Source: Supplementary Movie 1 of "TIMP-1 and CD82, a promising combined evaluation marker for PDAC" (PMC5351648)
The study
The authors ask whether TIMP-1, a secreted inhibitor of matrix metalloproteinases, interacts with the tetraspanin membrane protein CD82 in human pancreatic adenocarcinoma cells, and whether this matters for cell migration.

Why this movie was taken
It follows CD82 in living cells exposed to TIMP-1. PANC-1 cells (human pancreatic carcinoma line) were transiently transfected with CD82-eYFP for 24 h and serum-starved for 4 h before imaging. The only signal, shown in green, is CD82-eYFP; there is no membrane, nuclear or organelle marker. Single panel, laser scanning confocal microscope, 37°C, 5% CO2. Recombinant human TIMP-1 (100 ng/ml) was added to the culture after a 30 min baseline. Four frames per minute (15 s apart) over 30 min of imaging. No clock or scale bar is printed. It is not stated exactly which frame marks the addition; the file probably starts at or near it. Many frames in the file are repeats.

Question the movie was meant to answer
Does the distribution of CD82-eYFP, or the shape of the cells, change after TIMP-1 is added, and if so when and where?

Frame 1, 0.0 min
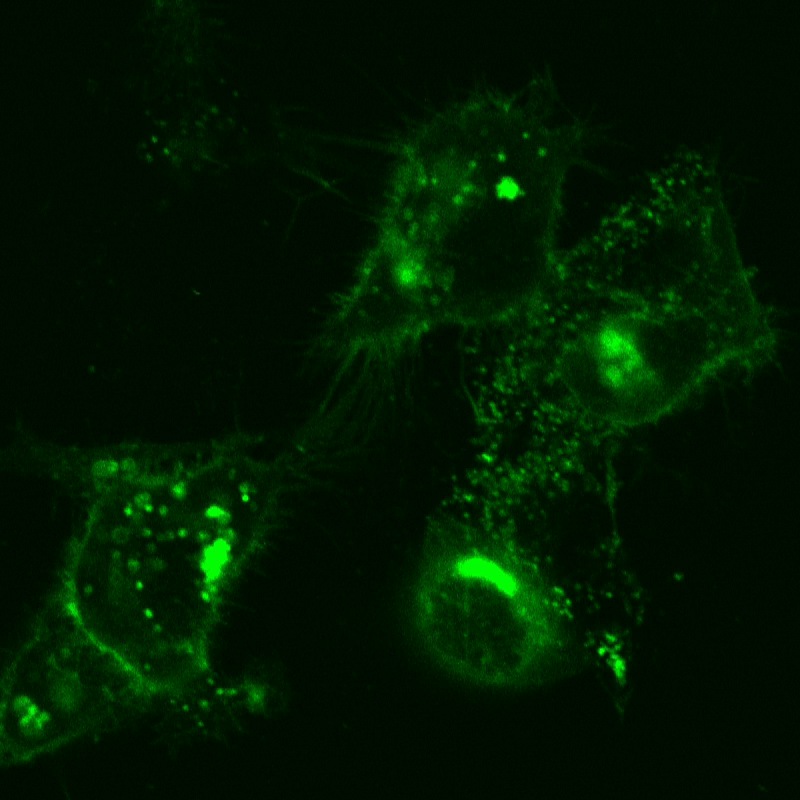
These pancreatic carcinoma cells are making and circulating CD82, a four-pass tetraspanin that clusters with integrins and other receptors in membrane microdomains and generally restrains migration. From other work, CD82 is made in the ER, passes through the Golgi to the plasma membrane, and is internalised into endosomes and lysosomes. The experiment probes whether TIMP-1, arriving from outside, engages surface CD82 and shifts this balance or alters cell shape.

At the start, CD82-eYFP already occupies both surface and internal pools. It outlines the cell margins and fills fine filopodia or retraction fibres, including a bundle reaching from the upper cell toward the lower-left cell. A curved ridge on the lower-left cell's outer flank looks like its border with a further cell at the corner, which carries its own lobed cluster of ring-like vesicles, probably enlarged endosomes. The lower-left cell holds round vesicles of its own. The lower cell instead concentrates CD82 in a crescent beside its nucleus, probably Golgi, within an ER-like haze, suggesting much newly made protein. The right-hand cell has a juxtanuclear cluster.

Dense puncta between the right-hand and lower cells could be vesicles in thin cytoplasm, or membrane left on the substrate; without a membrane marker I can't decide. Because transient expression varies, and intracellular CD82 precedes any visible response, each cell must serve as its own baseline.

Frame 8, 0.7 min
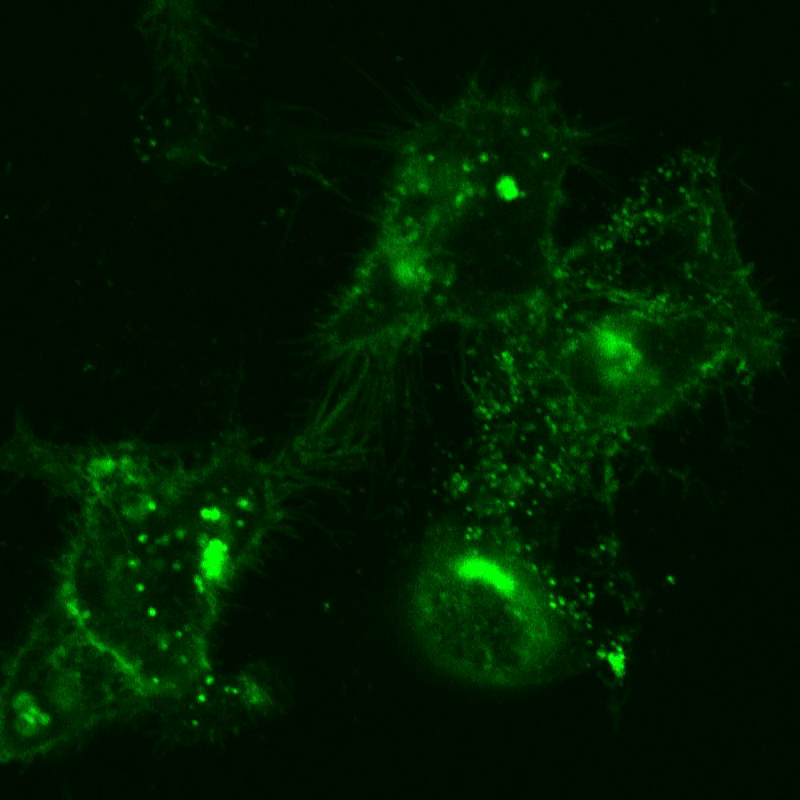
The cells keep their small CD82 carriers in constant motion while their overall architecture holds steady. Between the right-hand and lower cells, the puncta rearrange so thoroughly from one 15 s scan to the next that most cannot be followed individually, whereas the fine fibres nearby largely keep their courses. That favours vesicles in a thin sheet of living cytoplasm over membrane left on the substrate, resolving most of my earlier doubt. They are probably endosomes or secretory carriers moved by microtubule motors, though which cell owns them is unclear.

The lower cell's Golgi-like crescent and the upper cell's compact body stay put, as expected of larger, anchored compartments. The right-hand cell's juxtanuclear pool dims and its edge blurs as branching fibres below it become clearer; the lower-left cell's ring-like vesicles also fade. A slight focal drift toward the substrate explains this better than CD82 moving to the surface. No TIMP-1 response is distinguishable yet from this ordinary traffic.

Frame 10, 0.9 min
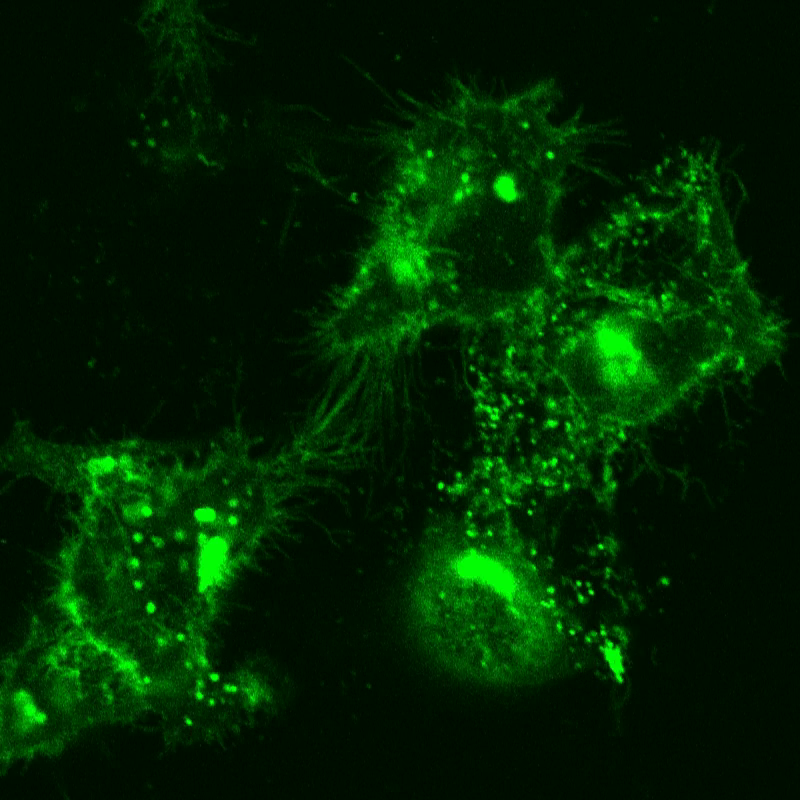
The cells keep shuttling small CD82 carriers while their larger compartments stay anchored. Puncta between the right-hand and lower cells have regrouped again, whereas the lower-left cell's larger vesicles barely shift and the lower cell's Golgi-like crescent holds its place. Small carriers are probably being hauled by motors, while bulky endosomes and lysosomes move less.

CD82-eYFP signal jumps in every cell and compartment at once, from Golgi-like pools to ER haze and fibres, by a similar factor of about 1.7-1.8 in bright and dim structures alike. Synthesis and eYFP maturation are too slow for this, trafficking would brighten one pool at another's expense, and a focus change would favour some structures over others. A changed laser or detector setting is therefore much likelier than a TIMP-1 effect; it may mark the moment of addition, but nothing in the frames says so. The right-hand cell's juxtanuclear pool brightens only in step with everything else, so this scan says nothing new about its earlier dimming.

Filopodia around the upper cell's free margin stand out more, with some seeming longer. A little extension is possible, but many were faintly present before. The cell outlines are otherwise unchanged.

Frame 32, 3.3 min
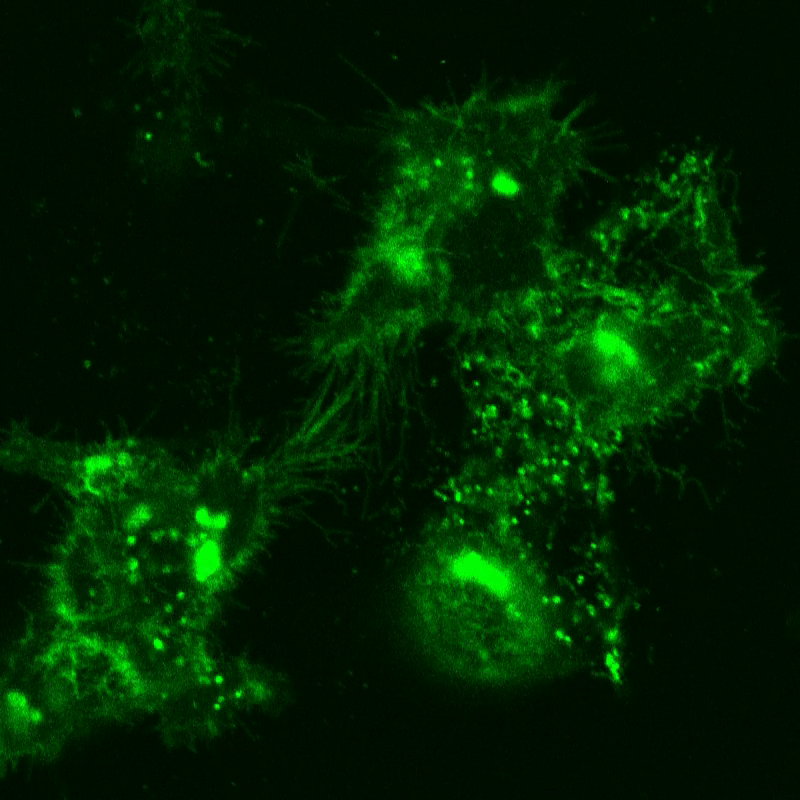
The cells continue to recycle and sort CD82 internally, with no clear net movement between surface and interior. In the thin region between the right-hand and lower cells, separate dots increasingly give way to short curved segments, small clusters and a few ring-like profiles by 2.8-3.3 min. Endosomes docking, fusing or extending tubules could produce this, but so could movement during the scan or a slightly different optical plane.

Larger compartments are also remodelling. In the lower-left cell, an oval vesicle becomes two-lobed and the long body beside it becomes shorter and rounder, suggesting slow late-endosomal or lysosomal contact, fusion or fission. The compact CD82 mass beyond the lower cell loosens into smaller pieces, which argues against inert debris.

The right-hand cell's juxtanuclear pool and several margins fade together, so I would not read this as export or internalisation. Filopodia fluctuate, but the cell outlines and the fibre bundle persist. Without a control, nothing here can be assigned to TIMP-1.

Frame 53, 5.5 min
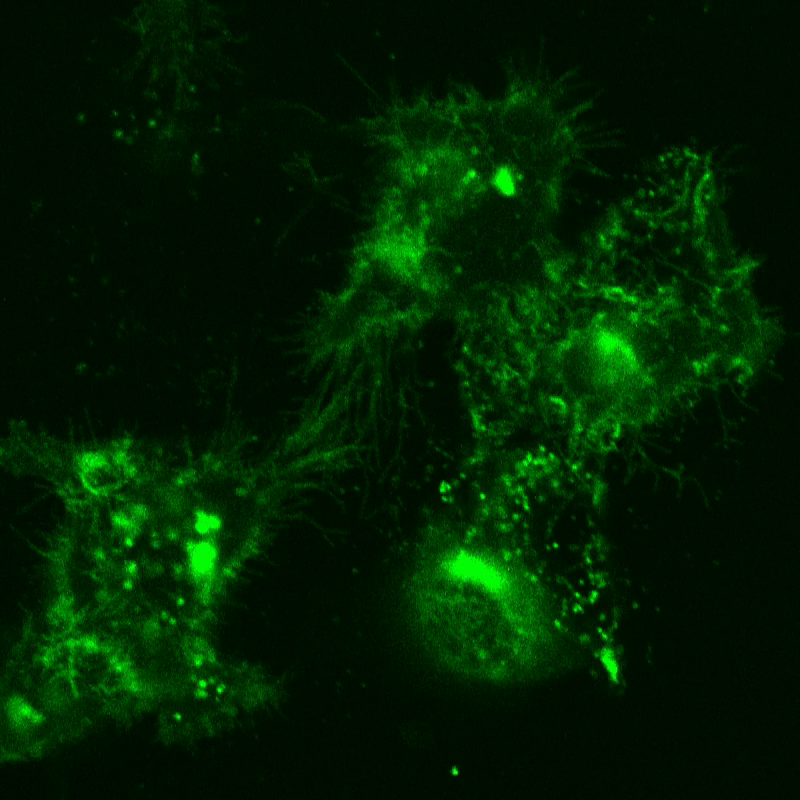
The cells keep redistributing CD82 among internal carriers, now with some local sorting. The bright puncta between the right-hand and lower cells separate: from about 4 min a darker gap opens, leaving finer, thread-like CD82 in the part of the thin sheet beside the right-hand cell and a group of dots and short tubules above the lower cell. Two neighbouring cells' endosomes pulling apart, a retracting sheet edge, or carriers moving within one cell could explain this, since ownership remains unmarked.

In the upper cell, discrete vesicles beside the compact body progressively become fewer and its central pool more diffuse. Fusion, dispersal or movement out of the optical section are all possible; I see no matching gain of CD82 at the surface. This cell's leading rim changes from a fairly smooth ridge to a more spiky edge, probably ordinary actin-driven protrusion.

The mass beyond the lower cell becomes compact again, so its earlier loosening was reversible. Cell outlines and the fibre bundle persist, giving no clear TIMP-1 response.

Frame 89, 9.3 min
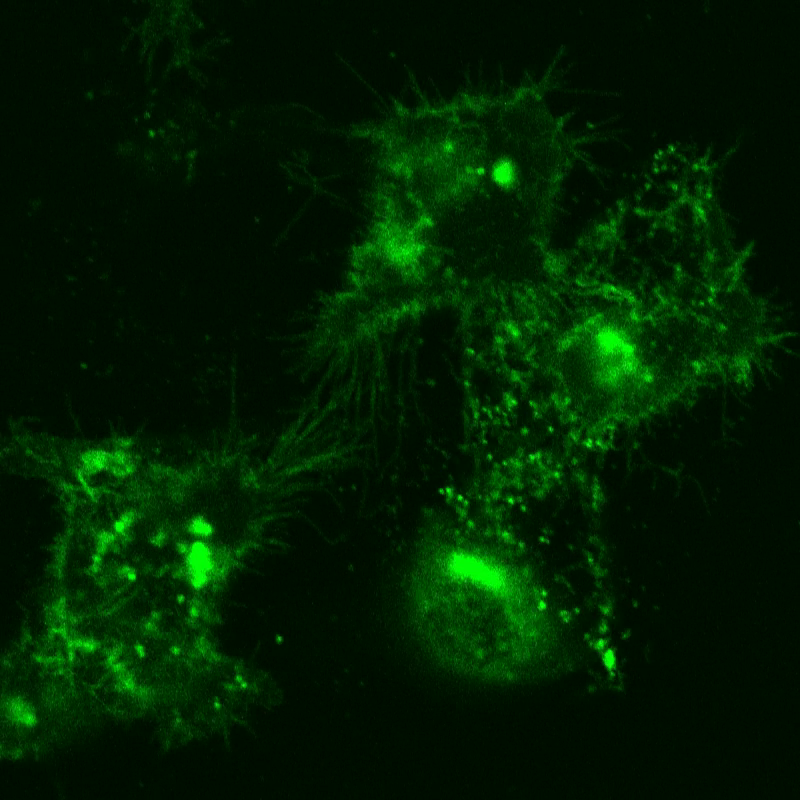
The cells keep sorting CD82 among endosomes without a net shift to or from the surface. In the thin sheet beside the right-hand cell, thread-like CD82 breaks into discrete dots by about 7-8.6 min, and the darker gap toward the lower cell fills with puncta again. The gap was therefore transient, which weakens my earlier idea of a retracting sheet edge or two cells' endosomes pulling apart. Tubules pinching into vesicles would fit, though a change of focal plane could also do this.

The right-hand cell's juxtanuclear pool looks a little brighter and more lobed from about 8 min, perhaps as carriers gather near the Golgi, but its earlier fluctuations make this uncertain.

In the lower-left cell, small vesicles disperse through the lower lobe while the large bodies stay put. Its curved border with the corner cell, fringed by fine processes reaching over that neighbour, shows a deeper gap by 9.3 min. Part of this contact may be loosening, or may have left the optical section.

The upper cell's rim is again a defined ridge bearing filopodia. Overall outlines hold, so no TIMP-1 response stands out.

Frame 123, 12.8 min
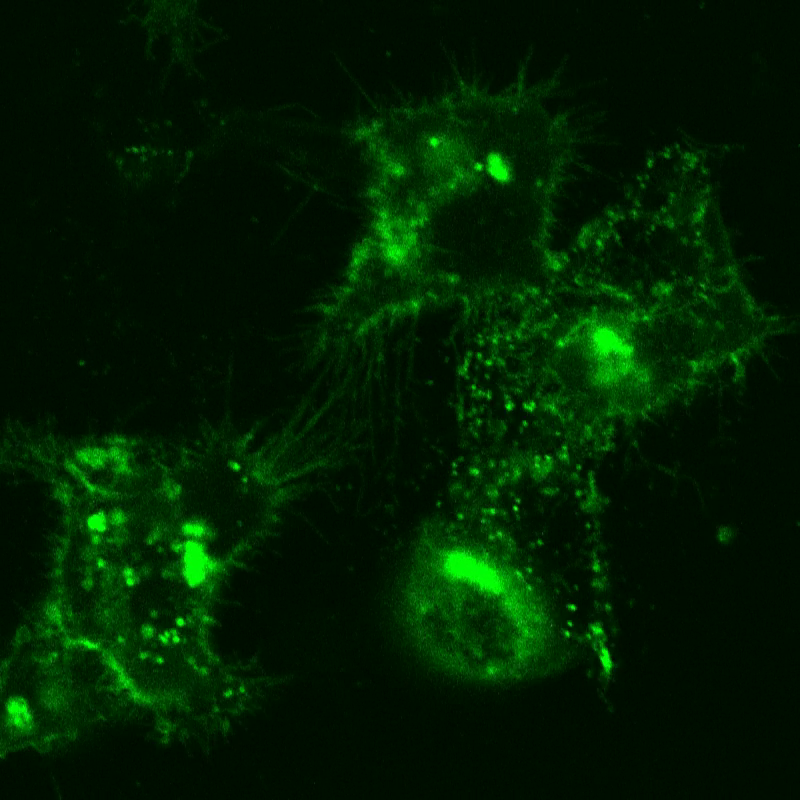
The lower-left cell is gathering its CD82 carriers into local groups while its largest bodies stay anchored. Small vesicles scattered through its lower lobe draw into a loose cluster from about 11 min, and the elongated vesicles across from the long body give way to a compact, rounder one by 12.8 min. This is probably endosomes clustering, with docking or fusion possible, though I cannot see membranes merge. Two puncta also appear near the base of the fibre bundle from 11.7 min, without visible CD82 gain along the fibres.

The curved border with the corner cell closes up and is a continuous, cleaner line by 12.8 min, so its gap at 9.3 min was not a lasting loss of contact. Its fringe of fine processes fades at the same time, so this is probably a section through the contact higher above the substrate.

Nuclear shadows sharpen while fine fibres and filopodia fade across several cells, again suggesting a higher optical section rather than coordinated retraction. Cell outlines and the fibre bundle persist, so clustering in one cell is weak evidence for a TIMP-1 response.

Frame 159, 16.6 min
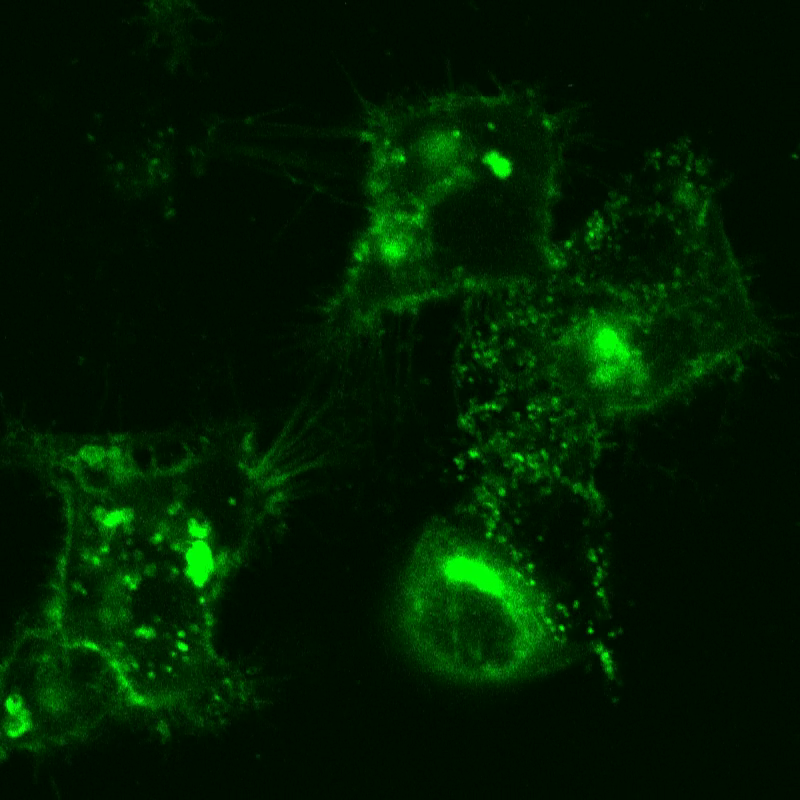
The upper cell starts to pull in. Between 12.8 and 16.6 min its tapered foot facing the lower-left cell narrows and shortens, and the cell's outlined area falls several percent below its earlier steady value, while thin fibres stay stretched along the path of withdrawal. Contractile retraction leaving retraction fibres is the likely process. Toward a faintly labelled neighbour at the upper left, a hazy veil resolves into straight fibres that run to that neighbour's edge, as if the two cells remain tethered. Nuclear shadows sharpen and substrate-level fibres fade in other cells too, so a higher optical section explains part of the thinning of the fibre bundle.

The lower-left cell keeps remodelling its endosomes: the group in its lower lobe spreads into separate vesicles and pairs, and higher up a rounded vesicle elongates from about 14 min and forms an irregular, joined-looking body with its neighbour by 16.0-16.6 min. Docking or overlap is possible. Along its upper margin, two CD82 ridges enclose dark gaps, perhaps a folding ruffle or vacuoles. The corner cell's large vesicle cluster again looks lobed and ring-like, as at the start, consistent with CD82 in limiting membranes.

I see no sustained surface-to-interior CD82 shift, and nothing ties one cell's retraction to TIMP-1.

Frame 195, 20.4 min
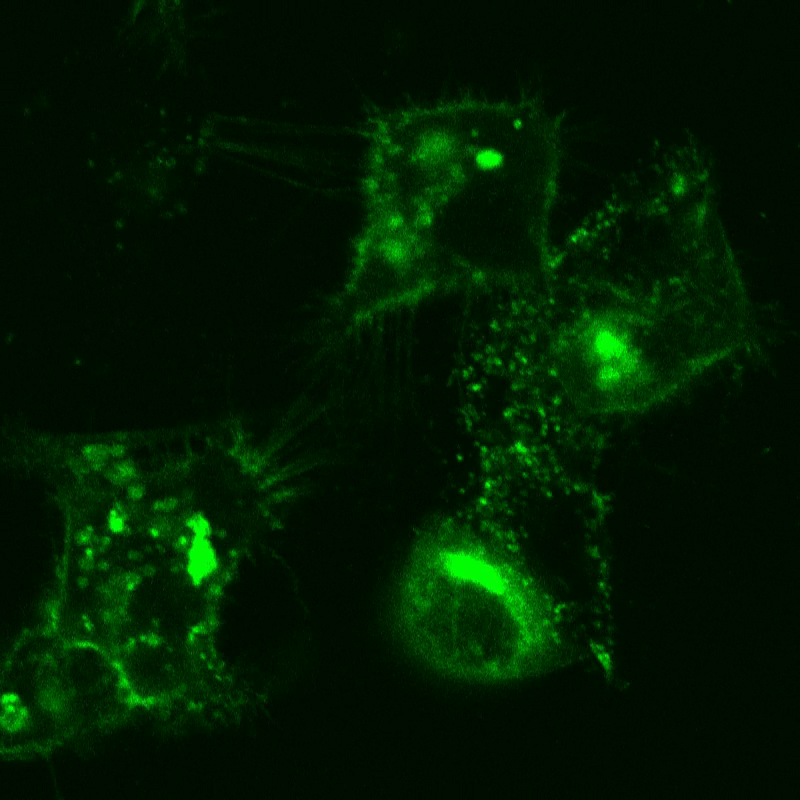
The upper cell continues to contract: by 20.4 min its outlined area is about 15% below its steady early value, its foot is short and blunt, and from about 18 min its upper rim also begins to move inward. The straight fibres toward its faintly labelled upper-left neighbour are now long and distinct, as expected if adhesive tethers are stretched while the cell body withdraws. Its compact body turns gradually while staying whole, and the juxtanuclear spot softens.

The cells keep moving CD82 among endosomes, with no lasting transfer to or from the surface. In the lower-left cell, the bright long body and the vesicle above it, separable until about 19.8 min, look continuous by 20.4 min; close docking is likely, though overlap or fusion remains possible. Its lower-lobe vesicles become dimmer and more scattered. The dark pockets between the paired ridges at its upper margin persist and are crossed by more thin strands, so this is a lasting fold or row of vacuoles.

Puncta beside the upper cell narrow into a row, while others line a dark oval above the lower cell and a strand ending in the compact mass. This suggests a further, weakly expressing cell whose endosomes skirt its nucleus and edge.

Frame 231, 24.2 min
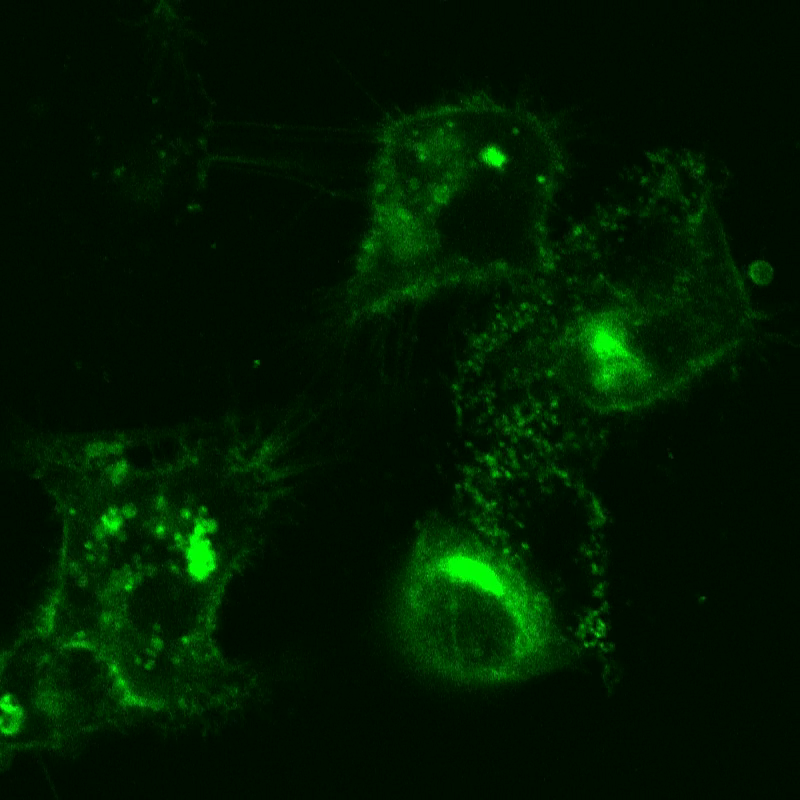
The upper cell rounds up. Between 20.4 and 24.2 min its left flank, upper rim and squared corner all move inward, leaving its outlined area nearly a fifth below the early value, while the outer margins of the right-hand and lower cells stay where they were. That difference rules out stage drift and makes local contraction likelier than a shift of optical section alone. Its juxtanuclear spot becomes diffuse at the same time. TIMP-1, ordinary motility or stress could each drive this.

Elsewhere the cells rearrange CD82 among internal carriers, without a sustained move to or from the surface. In the lower-left cell, the long body shows separate round vesicles at its upper end by 24.2 min, so my suggested fusion looks more like clustering. Other vesicles gather across from it.

The compact mass beyond the lower cell loosens from about 22 min into dots and small rings; this is probably a reversible endosome cluster at the tip of the weakly expressing cell, whose curved edges puncta now line more clearly.

A round, CD82-rimmed body enters from outside the imaged area at about 23.2 min and drifts up to the right-hand cell. It did not bud from that cell, and is probably a shed vesicle or bleb.

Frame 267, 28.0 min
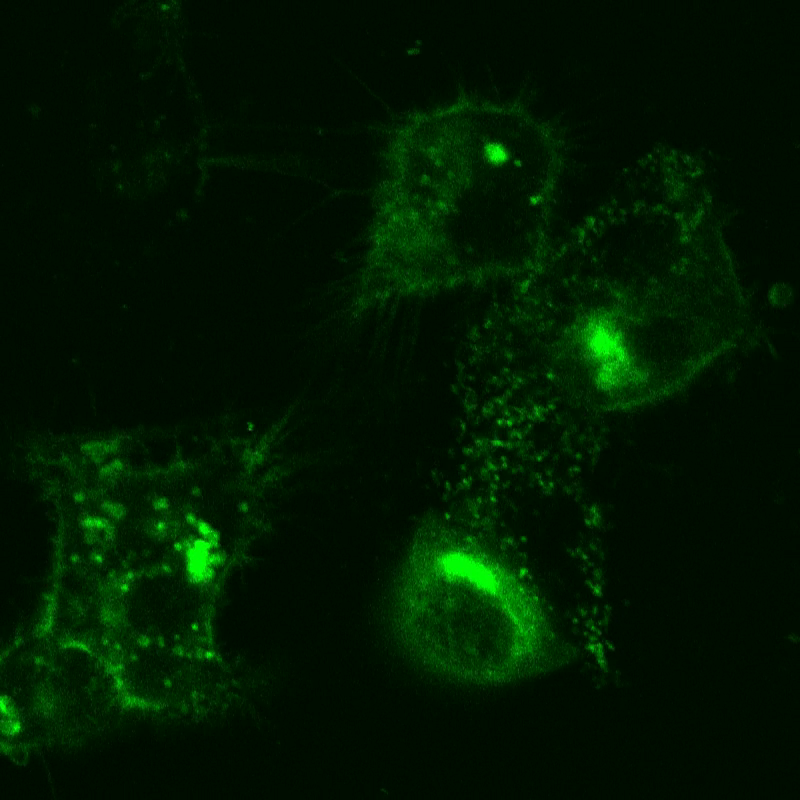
The upper cell's contraction runs down. Its left flank and rim creep in until about 26 min, and by 28.0 min it sits rounded and compact, with its outlined area roughly a fifth below the early value. Short filopodia still project from its rim and retraction fibres still run toward its neighbours, so it has withdrawn without letting go. The right-hand and lower cells keep their form, and the Golgi-like crescent persists.

The lower-left cell keeps rearranging its endosomes while their CD82 stays internal. Its bright long body becomes increasingly knobbly from about 26 min, and by 28.0 min a curved arm of distinct vesicles extends from a shorter core. That further supports a cluster of docked late endosomes or lysosomes, although one compartment shedding vesicles is possible. The group across from it loosens into separate round and curved profiles, and small vesicles form a loose row below the nucleus, some near the cell's edge, without a gain in margin signal that would indicate exocytosis.

The round, CD82-rimmed body hovers beside the right-hand cell and dims from about 27.4 min, as expected of an unattached vesicle or bleb. The weakly expressing cell's tip cluster stretches and regroups reversibly. One cell has thus changed shape, but no CD82 redistribution can be tied to TIMP-1.

